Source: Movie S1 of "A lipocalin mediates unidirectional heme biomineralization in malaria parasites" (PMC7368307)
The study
Blood-stage malaria parasites digest the hemoglobin of their host red blood cell and sequester the released heme as crystals called hemozoin. In Plasmodium falciparum this happens in a single large food vacuole. The authors alter or remove expression of PV5, a lipocalin-like parasite protein, and test what it does in hemozoin formation.

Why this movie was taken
It compares live P. falciparum of the conditional knockout line pv5-3xHA:loxP, grown in human red blood cells, 36 h after invasion. Left panel: DMSO-treated control. Right panel: rapamycin-treated (RAP), which induces DiCre-mediated excision of the PfPV5 gene. Both panels are differential interference contrast (DIC) recordings, with no fluorescent marker; hemozoin is seen as the dark granular material inside infected cells. There are 120 frames, about 0.5 s apart, covering 0 to 59.5 s, shown at 4x speed; elapsed time is printed at upper right. Scale bar 5 µm.

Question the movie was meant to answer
How does hemozoin in the food vacuole behave over about one minute in each condition, and does it differ between control and RAP-treated parasites?

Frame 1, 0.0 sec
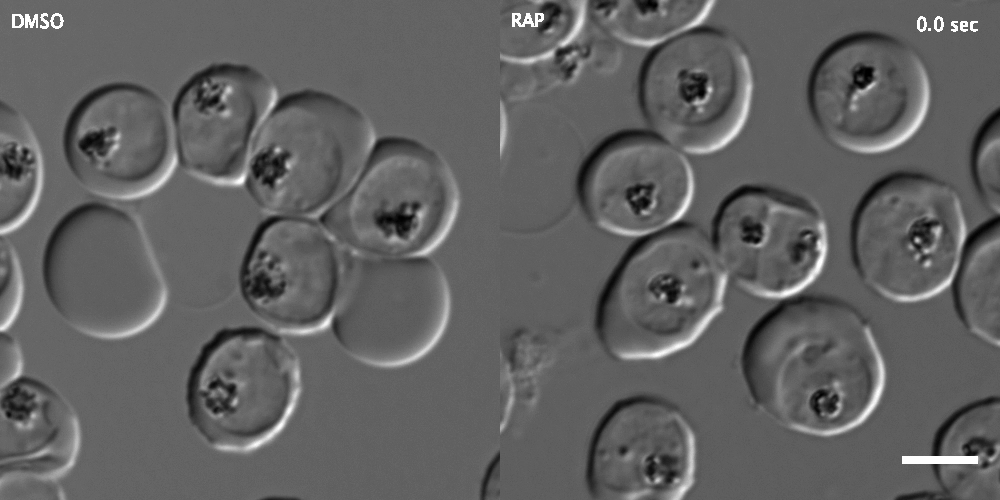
Each infected red cell holds a trophozoite-stage *P. falciparum*, probably nearing schizogony at 36 h, that is consuming its host's hemoglobin. The parasite takes hemoglobin up by endocytosis and delivers it to one acidic food vacuole, where proteases break it down for amino acids. This frees heme, which is toxic, and the parasite makes it safe by crystallizing it into hemozoin. From other work, crystals in a healthy vacuole are separate and tumble constantly in the fluid lumen, so their motion reports on both the crystals and their surroundings. The experiment asks whether that behavior survives loss of PV5, a lipocalin-like protein that might influence how crystals form or assemble.

Parasites in both conditions have already made abundant hemozoin, confined to one dark cluster per parasite, while the smooth, pigment-free red cells among the controls are uninfected. One RAP-treated host cell has two pigment clusters in separate compartments, most likely a double infection. Control vacuoles hold many distinguishable granules, loosely spread, whereas several RAP-treated parasites carry smaller, tighter clumps. That hints that crystals pack or stick together without PV5, but focal plane and parasite age could contribute. So pigment still forms after RAP treatment; a single frame cannot show whether it moves.

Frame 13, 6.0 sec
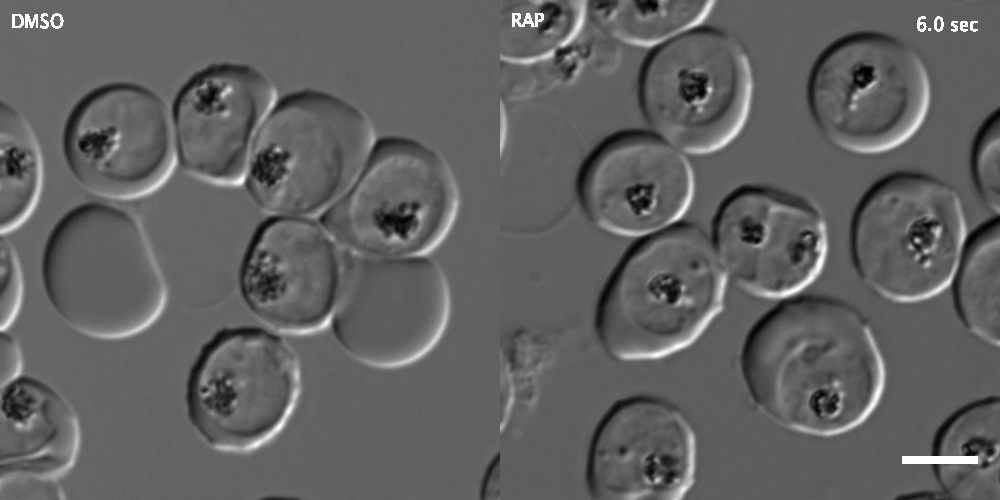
Hemozoin crystals in the control food vacuoles are moving independently of one another, which indicates a fluid lumen and crystals that are not all stuck together. Within a second or so the granules swap positions and gaps open and close between them, most clearly in the two lowest parasites of the central control group. Each swarm nevertheless stays in the same part of its parasite, held in by the vacuole membrane. The host cells and the uninfected red cells stay still, so the motion arises inside the vacuole. Thermal agitation probably contributes, and chemically driven propulsion has been proposed in other work.

The RAP-treated parasites behave differently: most clusters keep nearly the same outline and internal pattern over 6 s, including the clump with a trailing tail and the compact ring-like one in the large host cell. This strengthens the earlier hint that crystals aggregate without PV5. A more viscous or crowded lumen, or poor parasite health, could also arrest them, and DIC cannot separate these.

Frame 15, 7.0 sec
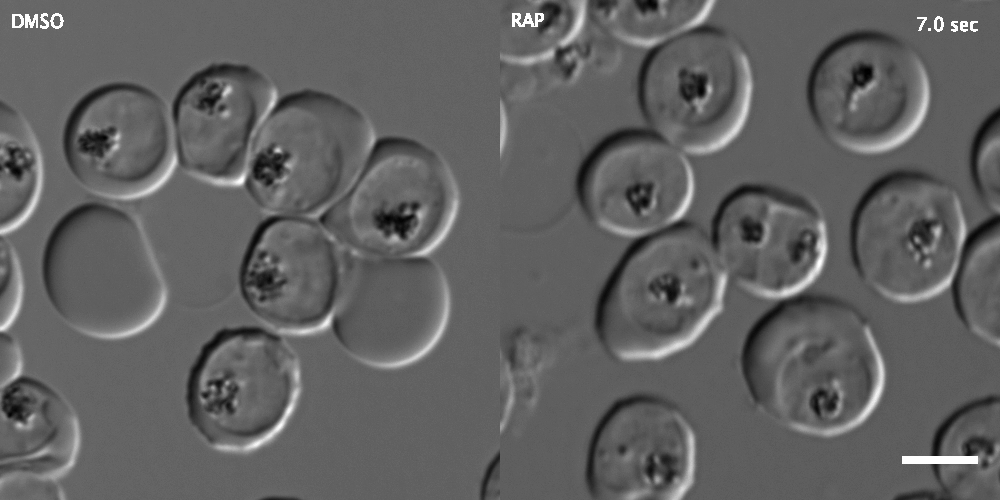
Control hemozoin reshuffles substantially within each half-second. In the lowest control parasite and the one above it, granules and the gaps between them have rearranged by each successive frame, so individual crystals cannot be followed reliably. For submicron particles in a watery lumen, thermal motion alone could plausibly shift them this far in half a second, so the movement does not require a motor, though it does not exclude added chemical propulsion. The swarms do not spread, as expected if the vacuole membrane confines them.

The RAP-treated clusters were essentially unchanged from 6.0 to 6.5 s. At 7.0 s all of them look softer and some, such as the ring-like clump in the large host cell, seem to change inside, but the outlines of their host cells soften at the same moment, so the RAP field has slipped out of focus. This frame therefore gives no evidence that RAP-treated crystals move. Focus changes can imitate motion in DIC, so a real rearrangement should appear in one vacuole while its host cell stays sharp, as it does in the controls.

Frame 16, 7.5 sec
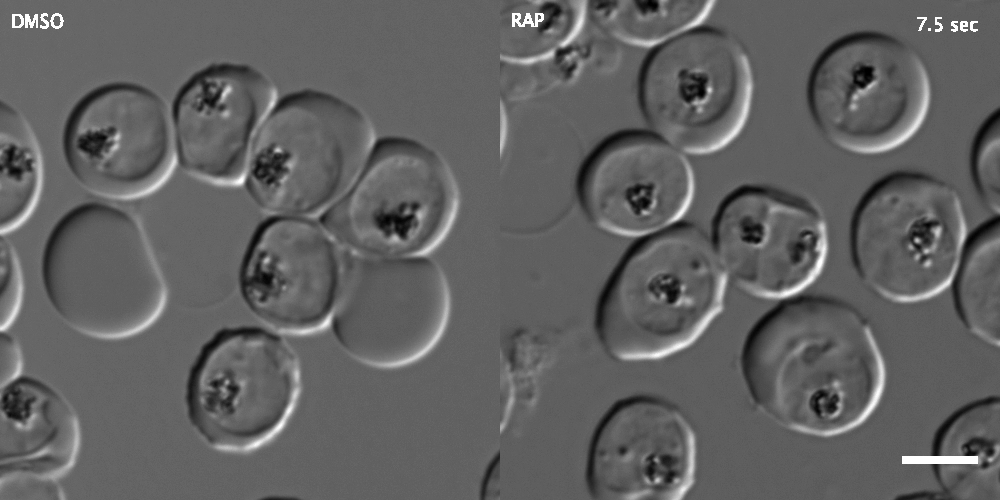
Control food vacuoles remain fluid, but their crystals do not all have the same freedom to move. In the control parasite just above the lowest one, loosely spaced granules regroup within half a second into a denser, elongated patch, and the swarm in the cell at the field's edge also rearranges. In the round cell at the upper left, the crystals are packed more tightly: the cluster's outline shifts and granules along its margin move, while its dense core changes little over this half second and a faint granule beside it stays put. Crowding probably limits how far crystals can move before meeting a neighbour or the vacuole membrane, although overlapping crystals in a dense cluster would also hide movement.

This matters for the comparison, because tight packing alone could slow the pigment in RAP-treated parasites. With focus restored, their clusters return to almost exactly the patterns they had at 6.5 s, including the one in the elongated cell; only the ring-like clump differs slightly inside. Freely moving crystals would not return to their former places after a second, so these are held, by sticking, crowding or a stiff lumen.

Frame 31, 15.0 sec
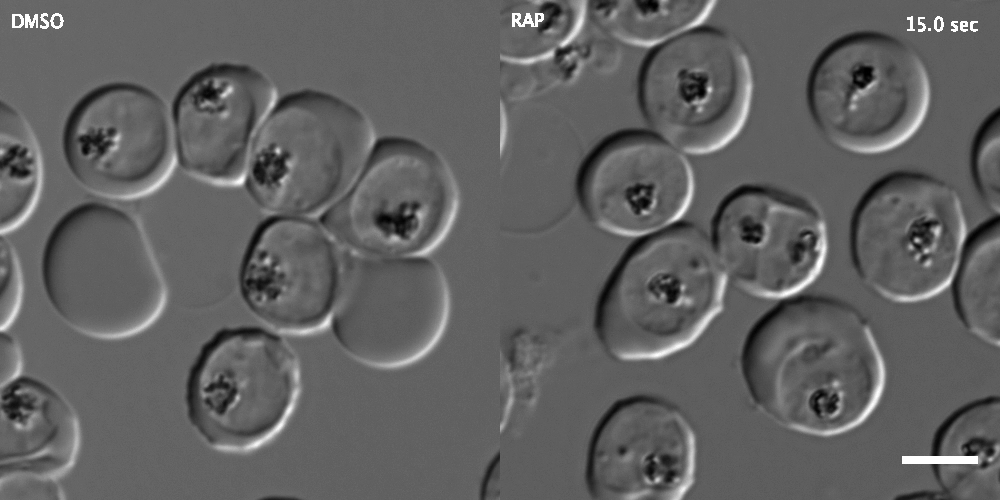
Given more time, crowded control crystals do exchange places. In the round control cell at the upper left, the cluster that was compact at 7.5 s opens into distinguishable granules with a new outline by 15 s. Its core therefore held only briefly: packing slows these crystals without binding them. In the lowest control parasite the swarm alternates between open and compact arrangements, with no net drift, as expected for continual mixing inside a closed vacuole.

The RAP-treated clusters keep their internal patterns over the same 7.5 s. The tailed clump keeps its thin extension, and the broad cluster in the right-hand cell keeps its granules and gaps. Crystals with apparent space around them are therefore not mixing, so crowding alone is a weaker explanation. Crystal-to-crystal attachment after PV5 loss is more likely, though a gel-like lumen could also hold them in place.

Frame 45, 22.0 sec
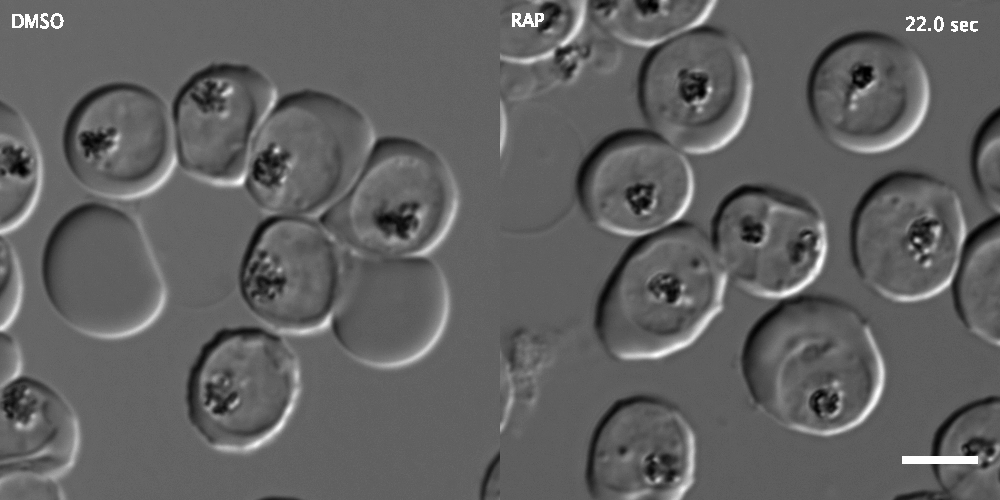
Control hemozoin is still mixing at 22 s with no sign of slowing, so most of the vacuoles are staying fluid under observation. In the lowest control parasite, granules spread around a clearer center by about 17.5 s, then lose that ring as they regroup, so the arrangement is only a passing one. The dense cluster in the right-hand control cell is an exception: it keeps its overall form, with small changes mainly at its margin. Poor mixing therefore occurs in one control vacuole too, perhaps because it is so full of pigment.

The RAP-treated parasites hold comparable arrangements: the ring-like clump in the large host cell keeps its form, and the tailed clump's extension still points the same way. This preserved orientation qualifies my preference for crystal-to-crystal attachment. A bound aggregate about 1.5 µm across, free in watery fluid, should turn visibly within several seconds by thermal motion. Attachment alone therefore seems insufficient; the aggregates are probably also wedged against or attached to the vacuole membrane, or held by a viscous lumen. DIC does not show that membrane clearly enough to decide.

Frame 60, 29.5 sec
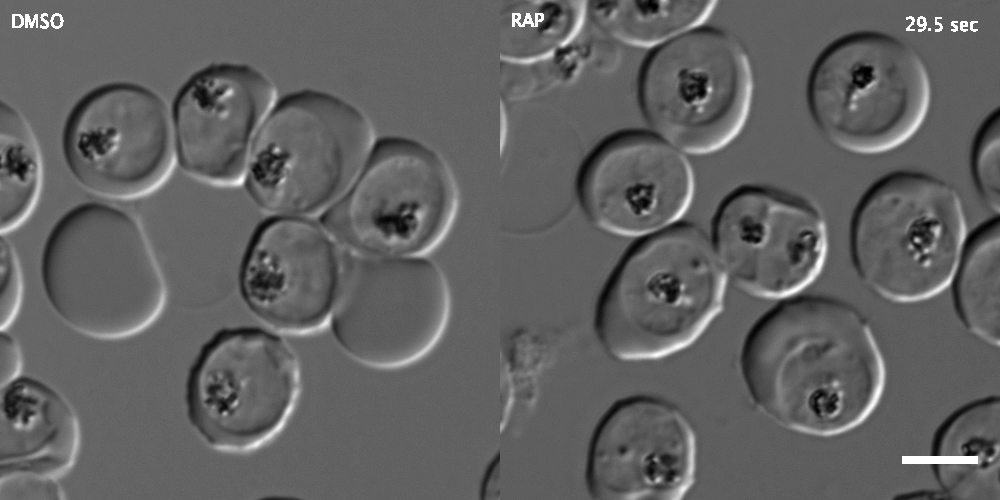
Most control food vacuoles keep their crystals in a steady state of mixing: arrangements recur, but none lasts. In the lowest control parasite, granules again surround a clearer center at about 26 to 27 s, fill it by 28 s, and sit closer together by 29.5 s. So the ring I called passing does come back, probably because free crystals repeatedly sample the same confined lumen, with the vacuole membrane setting the outer limit. The parasite above it goes from scattered granules to a darker core with loose granules around it, which its neighbors' reversals suggest is temporary crowding rather than sticking.

The RAP-treated clusters show no comparable exchange. Both pigment clusters in the doubly infected cell keep their form, as do the ring-like and tailed clumps. If that host does hold two parasites, the restraint arises in each vacuole separately. This supports a shared defect in crystal assembly or the vacuole after PV5 loss, but still cannot separate aggregation from a stiff lumen or membrane attachment.

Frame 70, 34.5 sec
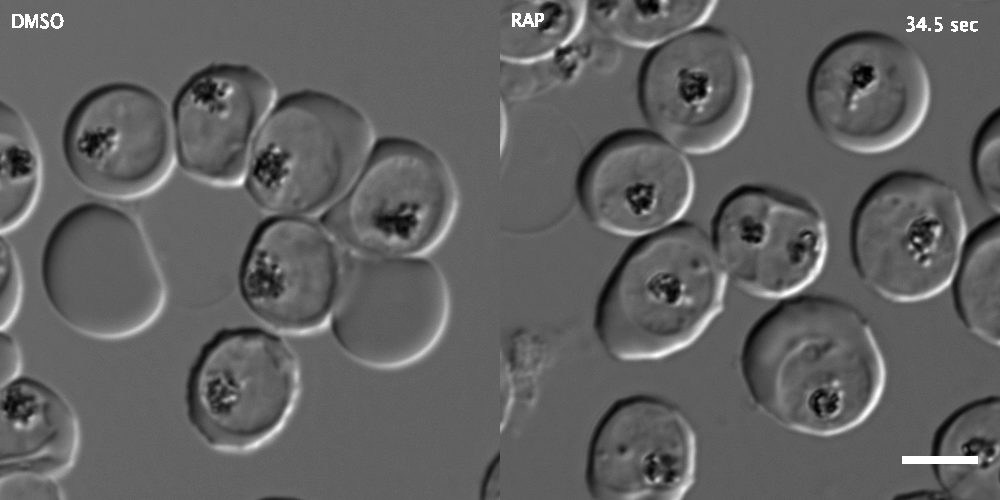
Control crystals keep separating after they crowd together, which supports my reading that the darker core in the parasite above the lowest one was not a stuck aggregate. By 30.5 to 31 s its granules are more evenly dispersed, and they are denser again by 34.5 s. In the round upper-left cell, the swarm loosens into distinct granules around 32 s and then draws in, while a faint granule just outside it barely moves. That granule probably lies in the cytoplasm, which would place the agitation in the vacuole lumen rather than across the whole parasite; it could instead be a crystal attached to the vacuole membrane.

The RAP-treated clusters still do not mix: the tail, the ring-like clump and the gaps in the broad right-hand cluster persist. What slow change they show since the start is shared by every cluster and by the host-cell outlines, so it reflects focus drift. After more than 30 s, a brief pause is an unlikely explanation. Lasting restraint after PV5 loss fits better, but these frames add nothing to separate aggregation from a stiff lumen or membrane attachment.

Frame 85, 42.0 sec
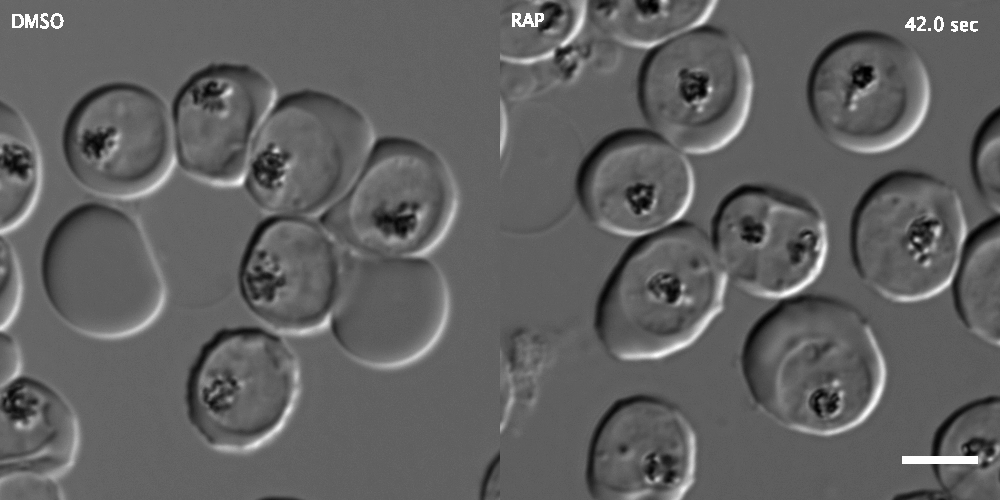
Control crystals go on exploring the whole vacuole lumen, and the area they visit shows how much room they have. In the parasite above the lowest one, several granules lie beyond a denser mass at about 38 to 39.5 s, and by 42 s that mass has spread into a broader pattern. In the lowest parasite, the swarm is open at 36 s and still spread at 42 s, but its granules now line a narrow gap. Neither swarm leaves its territory, nearly 3 µm across in both, so that territory probably approximates the lumen. The neighboring uninfected red cell stays still throughout.

The RAP-treated clusters do not map their lumen in this way: the tail, the ring-like clump and the gaps in the broad cluster persist. Their vacuoles could therefore be roomy but hold bound or tethered crystals, or could be shrunken tightly around the pigment. The second possibility would explain the lost rotation without a stiff lumen, but a membrane or lumen marker would be needed to test it.

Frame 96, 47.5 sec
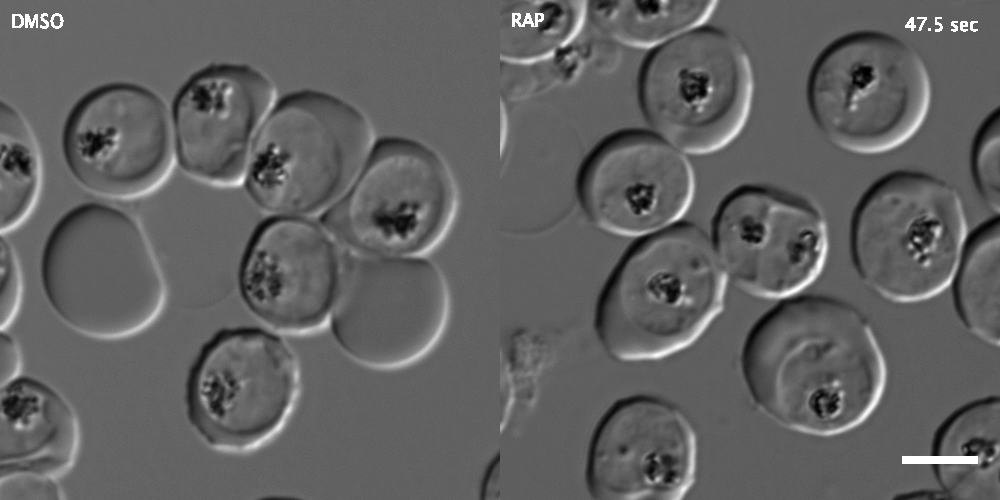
Control crystals are still mixing freely at 47.5 s. In the lowest control parasite, granules surround a clearer gap around 44 s, fill much of it by 45.5 s, and lie in a looser, elongated swarm at the end. A solid body inside the lumen that excluded crystals should leave a lasting gap, so this supports my reading of the recurring ring as chance spacing among mobile crystals. In the parasite above it, granules disperse again by 47.5 s, further evidence that its dense phases do not bind them together.

The RAP-treated clusters keep their form: the tail, the ring-like clump, both clusters in the doubly infected cell and the gaps in the broad cluster all persist. Those persistent gaps show that their crystals hold a fixed spacing rather than merely being slow to cross open fluid. A bound or tethered network after PV5 loss would explain this, as would a gelled lumen; the frames do not choose between them.

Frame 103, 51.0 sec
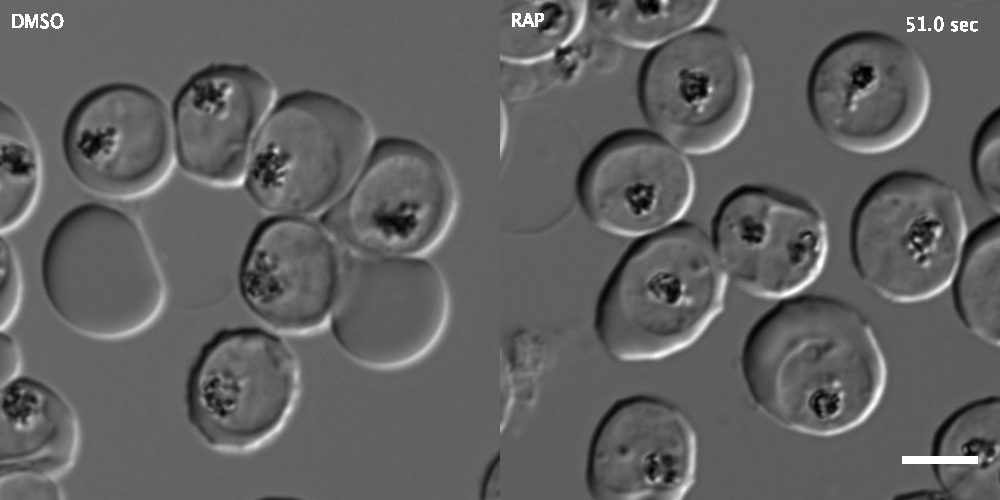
Control crystals are still mixing without slowing. In the lowest control parasite, the loose, elongated swarm rounds up by about 50 s, and its granules again surround a clearer center at 51 s. The parasite above it goes from scattered granules to uneven, denser patches with loose granules beyond them. In the cell at the field's edge, crystals gather into a compact mass around 49 s, open into separate granules by 50 s and regain a dense core by 51 s, so even tight packing reverses within a second or two.

The RAP-treated clusters keep their tail, ring-like form and internal gaps. This sets a rough limit on the viscosity explanation: in the mixing controls much of the pattern is replaced within half a second and most of it within 5 s, whereas the RAP-treated clusters have changed no more in 51 s than those controls do in half a second. If viscosity alone slowed similar-sized crystals, the lumen would probably have to be at least about a hundred times more viscous. Modest thickening after PV5 loss is therefore unlikely to suffice, leaving bound or tethered crystals, tight confinement or a true gel.

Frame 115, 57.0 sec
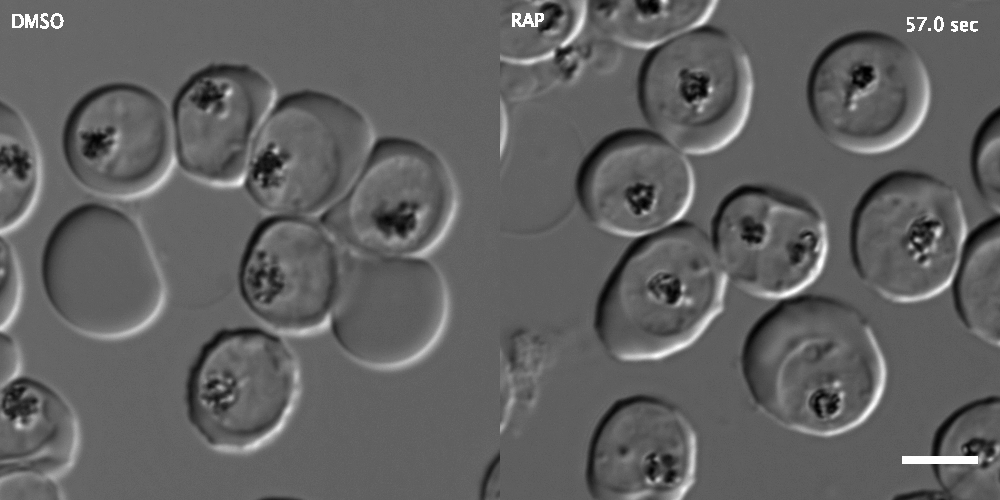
Control vacuoles remain fluid almost to the end of the recording. In the lowest control parasite, granules surround an open center at 51 to 52 s, draw into a tighter loop around a small gap by 55 s, and have rearranged into an arc and a bar by 57 s. The parasite above it reshuffles its loose granules within the same territory. Neighboring swarms change in opposite directions: crystals in the cell at the field's edge loosen into separate granules, while those in the upper cell with the broad pigment-free host region crowd together. This lack of synchrony fits independent agitation in each vacuole rather than a disturbance shared across the sample.

The RAP-treated clusters still keep their tail, ring-like form and internal gaps, in both compartments of the doubly infected cell too. Restraint shared by so many parasites is unlikely to reflect one sick cell, and probably follows from PV5 loss. However, this is one field per condition, and excluding an effect of rapamycin itself would require treated parasites that retain PV5.

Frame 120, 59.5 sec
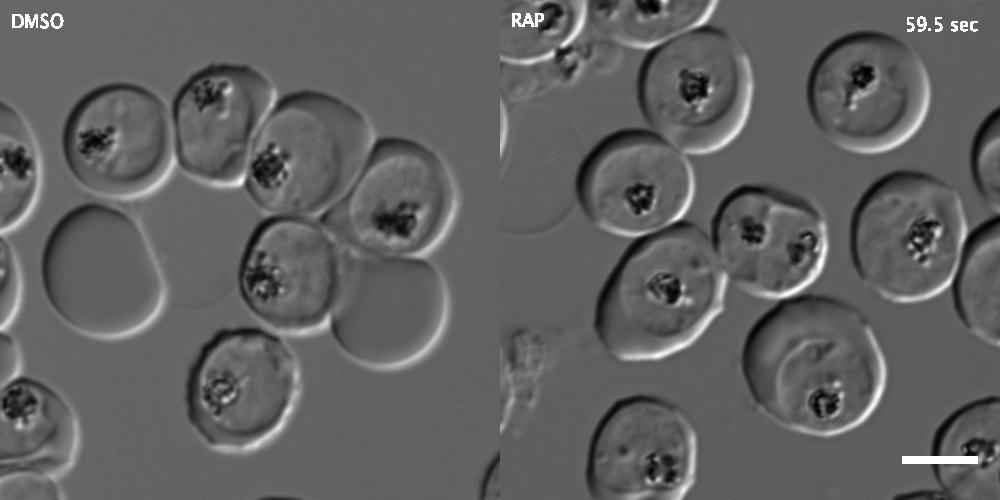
Control vacuoles are still fluid when the recording ends. In the lowest control parasite, crystals open into a ring around a clearer center once more. In the parasite above it, scattered granules gather into a denser mass with a few left outside. In the upper cell with the broad pigment-free host region, the mass that had crowded together spreads into a more even patch with separate granules at its margin by 59.5 s, so that crowding did not bind its crystals either. Two granules at the edge of this swarm hold their places meanwhile, so a few control crystals may also be attached, or lie outside the lumen.

The RAP-treated clusters finish with their tail, ring-like form and internal gaps intact. Over one minute, then, hemozoin mixes continually in most controls and is held almost motionless after PV5 excision, although it still forms. One explanation I have not raised is that, without PV5, crystals branch or grow into one another, giving a rigid cluster with fixed gaps that easily wedges in the vacuole. That would place the main defect in crystal growth rather than lumen fluidity, but it is a guess here: electron microscopy would be needed to see the crystals' form, and a membrane marker to see their fit.

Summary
Each trophozoite digests host hemoglobin in an acidic food vacuole and crystallizes the released heme into hemozoin. Crystal motion reports how freely the crystals move and how much room the lumen gives them. In most controls, crystals mixed from the first seconds to 59.5 s: much of each pattern was replaced within half a second and most within 5 s. The lowest parasite's swarm repeatedly opened around a clearer center (for example at 17.5, 26–27, 44, 51–52 and 59.5 s) and regrouped between times, while the parasite above it alternated between dense and scattered. Even the crowded upper-left cluster loosened by 15 s and again around 32 s. The exception is the dense right-hand control cluster, which kept its overall form all minute. Swarms stayed in territories about 2.3 to 2.9 µm across, consistent with confinement by the vacuole membrane, and nearby uninfected red cells stayed still. Thermal agitation is sufficient to explain the motion, though chemical propulsion remains possible.

RAP-treated parasites had also made hemozoin, but their clusters did not mix. The tailed clump, the ring-like clump, both clusters in the doubly infected cell and the gaps in the broad cluster remained recognizable for the whole minute. A brief blur at 7.0 s and a slow drift in appearance affected the host-cell outlines too, so both are focus changes; any real motion was very slight, perhaps in the ring-like clump.

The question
Hemozoin behaves differently in the two conditions: crystals rearrange continually in seven of the eight control vacuoles that could be compared, whereas all nine RAP-treated clusters followed are held almost motionless. Half-second change is roughly ten times larger in the mixing controls. The movie answers this descriptive question clearly for the parasites shown. Comparing 0, 7.5, 29.5, 47.5 and 59.5 s shows it best: the two lowest central controls differ each time, while RAP-treated clusters keep their form and orientation.

It answers the cause only partly. Attached or intergrown crystals, tethering, tight confinement and a gelled lumen all remain possible. With one field per condition, the movie cannot exclude a rapamycin effect or show that PV5 acts directly.

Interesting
First, RAP-treated clusters show no visible rotation. Free aggregates in watery fluid should turn within seconds, so wedging or tethering to the vacuole membrane seems likely (moderate confidence). A vacuole-membrane marker with faster three-dimensional imaging, plus electron microscopy, could show the fit and crystal form. Lysing vacuoles gently would test whether the clusters stay together.

Second, two RAP-treated parasites, in the elongated cell and the lowest cell, each have a small dark spot apart from the main cluster that holds its position to within about 0.1 µm. Fainter spots occur in other parasites of both conditions. These could be hemoglobin-carrying vesicles, a small separate pigment compartment or unrelated organelles (low confidence). Polarized light would test for hemozoin, and a vacuole marker would identify the compartment. Counts in both conditions are needed.

Third, control mobility varies: the dense right-hand cluster changes mainly at its margin, while looser swarms mix throughout and a few granules beside them stay fixed. Crystal load relative to lumen volume may set mobility (moderate confidence, since overlap can hide motion). Restraint is therefore not unique to PV5 loss, although that control cluster still changes several times more per half second than RAP-treated clusters. Tracking motion against hemozoin content and vacuole volume in age-matched parasites would help separate crowding from PV5 loss.

